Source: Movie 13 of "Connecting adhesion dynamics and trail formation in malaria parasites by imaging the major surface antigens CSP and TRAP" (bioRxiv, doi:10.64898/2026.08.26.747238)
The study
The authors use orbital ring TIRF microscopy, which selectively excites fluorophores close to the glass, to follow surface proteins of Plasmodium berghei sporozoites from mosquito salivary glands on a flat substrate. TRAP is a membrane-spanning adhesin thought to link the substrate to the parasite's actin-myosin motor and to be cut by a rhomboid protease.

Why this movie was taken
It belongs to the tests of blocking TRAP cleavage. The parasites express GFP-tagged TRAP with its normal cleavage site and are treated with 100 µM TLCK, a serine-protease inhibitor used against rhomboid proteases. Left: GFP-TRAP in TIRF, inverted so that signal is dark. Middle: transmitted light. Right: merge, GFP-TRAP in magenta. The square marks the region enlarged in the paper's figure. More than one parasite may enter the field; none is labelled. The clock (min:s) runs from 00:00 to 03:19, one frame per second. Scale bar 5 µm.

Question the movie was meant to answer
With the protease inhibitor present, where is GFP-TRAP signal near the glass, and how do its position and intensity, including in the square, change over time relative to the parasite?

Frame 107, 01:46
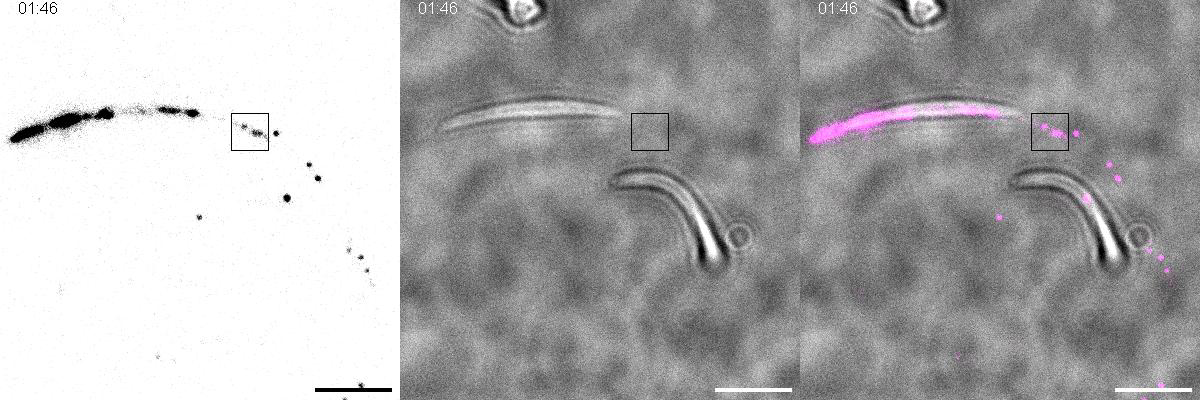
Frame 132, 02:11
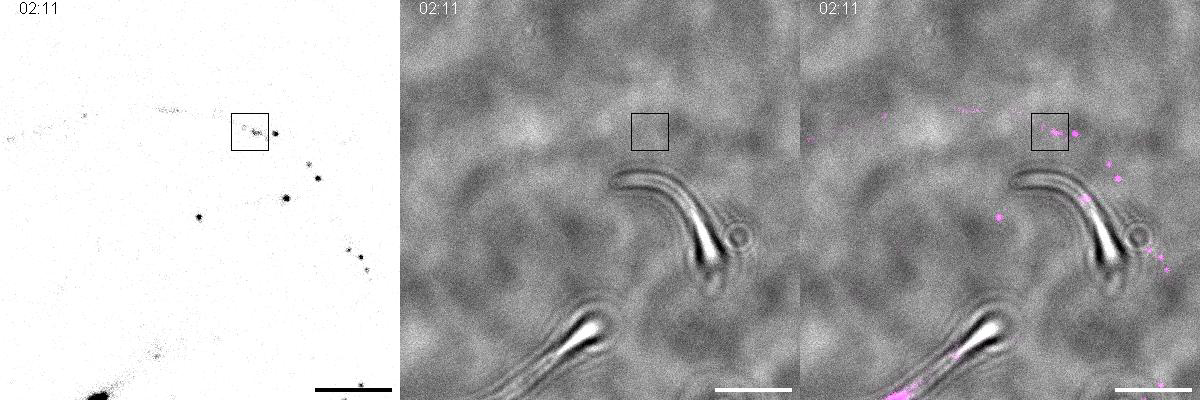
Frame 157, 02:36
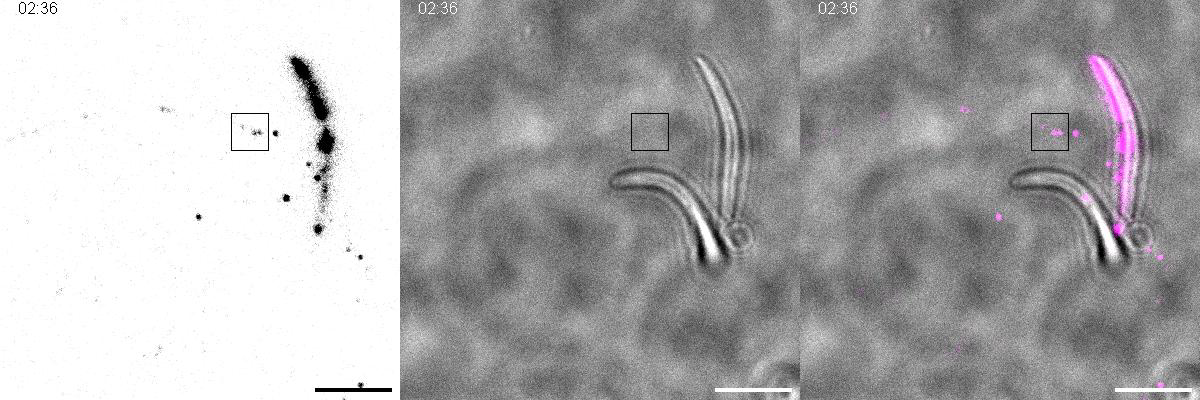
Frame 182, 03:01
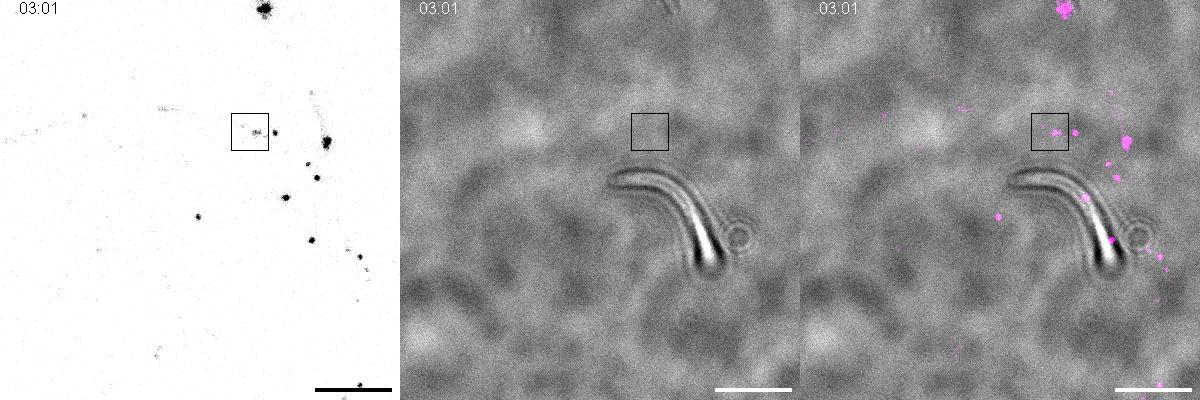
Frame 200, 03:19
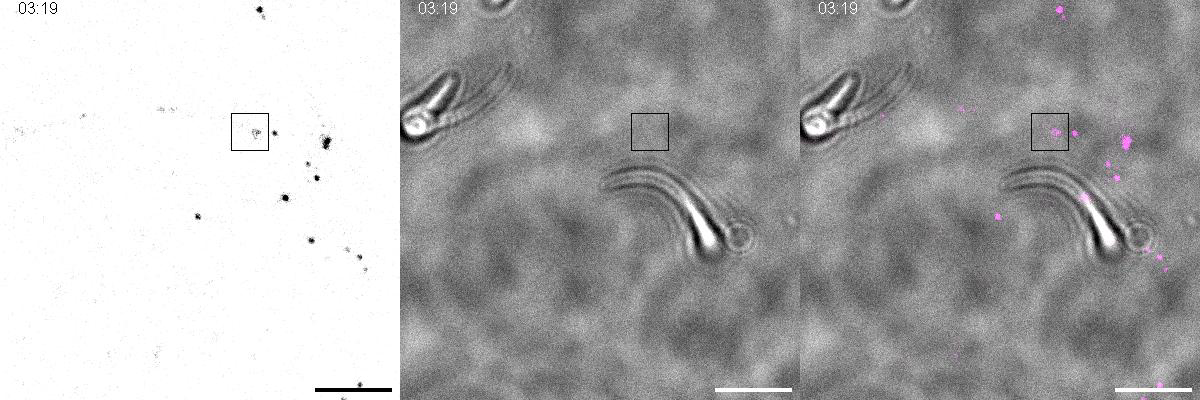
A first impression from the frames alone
The spot where the front lands is where TRAP later anchors and is finally left. The front lands as one isolated TRAP patch at about 02:21-02:22. Relative to the square, the centre of that patch (02:22, 02:27), the mid-body patch that stops moving (02:36, 02:44) and the durable deposit left after the tail passes (02:50 to 03:19) agree within about 0.3 µm. The notes treat landing and deposit as separate events. Between 02:33 and 02:36 the second TRAP patch moves about 2.4 µm with the cell, reaches this place and stops. Either a small landing adhesion persisted while TRAP-rich membrane slid over it, or material left at landing primed the site so that a later patch caught there. This could be one adhesion followed from front contact to tail release under TLCK.

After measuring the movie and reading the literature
First touchdown spot becomes the adhesion left behind
In one drug-treated malaria parasite, adhesive protein stayed at the spot where the raised front touched down while the body slid over it, and part was left there when the tail passed, which is the adhesion life history the source paper already describes.

Three limits come first. Whether the same molecules stay at the spot cannot be tested in this movie. The decisive gap check rests on one frame. And touchdown does not generally predict a deposit: 3 of 8 contact events in three recordings were clear.

A sporozoite treated with TLCK crosses a stationary neighbour with its front raised. At 02:21 the front comes down and one TRAP patch appears where there was no signal. Landing patch and later deposit have centroids 0.23-0.27 µm apart, with negligible drift. On this 16 µm track a random visited position would match so strong a deposit in 5% of cases, and any deposit in 24%.

Was it one adhesion, or a primed place that caught a later patch? In the kymograph a horizontal line runs unbroken from landing to the end, 58 s later, while cell-borne patches cross it diagonally. The dark gap between the first two patches reads 26-113 before and after the site but 208 in frame 156, when it should cross it. The second patch does not stop: it covers the site at 02:36 and then continues with the tail, so the first reader's stills showed two overlapping objects. At tail departure site signal drops from 214 to 150 in two seconds and the rest persists, slowly declining.

I read this, for one cell, as a substrate-fixed TRAP site made at touchdown, passed over by the body and partly abandoned, at about 75%. Force, molecular identity and any role of TLCK are untested. Almost half the site's pixels are clipped, so amounts cannot be used.

Elsewhere, untreated Movie 6 gave 2 of 2 touchdowns with lasting signal, at the 87th and 94th percentile of visited pixels. The earlier glider in this movie was partial, its nearest deposit about 0.56 µm from where it landed. Movie 7 gave 0 of 4, though that parasite often lifted away again. Movies 14 and 15 are the same recordings as 6 and 13.

The source paper already states the biology: TRAP signals from the apical side stay fixed to the substrate, drop, and persist as trail, similarly under TLCK. Figure 4C draws a raised front coming down on a site, Figure 5F,G shows the sequence for this movie's earlier glider, and Figure 6A plots a Movie 6 touchdown. PMC12583564 describes anterior formation and posterior disassembly of contacts by RICM. What remains is an unplotted illustration, not a new finding.

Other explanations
1. Priming, with the second patch caught (about 7%): against it, that patch continues with the tail. A swap of material at frames 156-158 cannot be excluded optically.
2. Membrane merely close to the glass, with a deposit formed there later (about 10%): TIRF cannot separate proximity from binding while the cell is overhead. Against it, signal persists after departure and the site stays bright as the gap passes. For it, several contacts left nothing.
3. Chance match of landing and deposit (about 5%): see the null; continuity argues against it.
4. Drift, bleaching, repeated frames or saturation (about 3%): fixed punctum stable, no repeated frames over 141-180. Saturation affects amounts and could hide a partial dip in frame 156, but not a return to background.

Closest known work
Nearest: the source preprint (opened: passages, Figs 4-6, S6). Same life history, front contact to plateau to trail, with and without TLCK. Left as new: only one unplotted example, landing over another parasite, with a gap-passing check.
PMC12583564 (opened, passages): RICM adhesion sites form at the anterior, reach the posterior and disassemble, citing Münter 2009; contact not TRAP, no deposit followed.
PMC3406075 (opened, passages): 100 µM TLCK inhibits TRAP cleavage and blocks gliding in their assay; trails stained at endpoint.
PMC12884444 (not opened, abstract only): traction force and a surface adhesin. Münter 2009 and the earlier TIRF study of stepwise attachment were seen only as cited.

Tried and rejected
Second patch arriving and stopping: rejected. Return to background between patches: rejected, on one frame. Drift and bleaching as cause: rejected. Movie 15 as replicate: rejected, same recording. Published intensity-loss comparison: not possible, plateau clipped; the apparent 40% loss is only a lower bound. Touchdown as a general predictor of deposits: not supported, 3 of 8. Counting the frame-150 mid-body contacts as touchdowns: rejected; one left nothing, the other's signal fell to 16 before rising with a later tail deposit nearby. Other automatic hits in Movie 6 at frames 68, 71 and 72 (edge of the body, not front touchdowns) faded to about 1; their late rises came from a later pass. Landing finder on Movies 14 and 15 gave no information because those files are merges. My first estimate of a 14% chance match is replaced by the measured null.

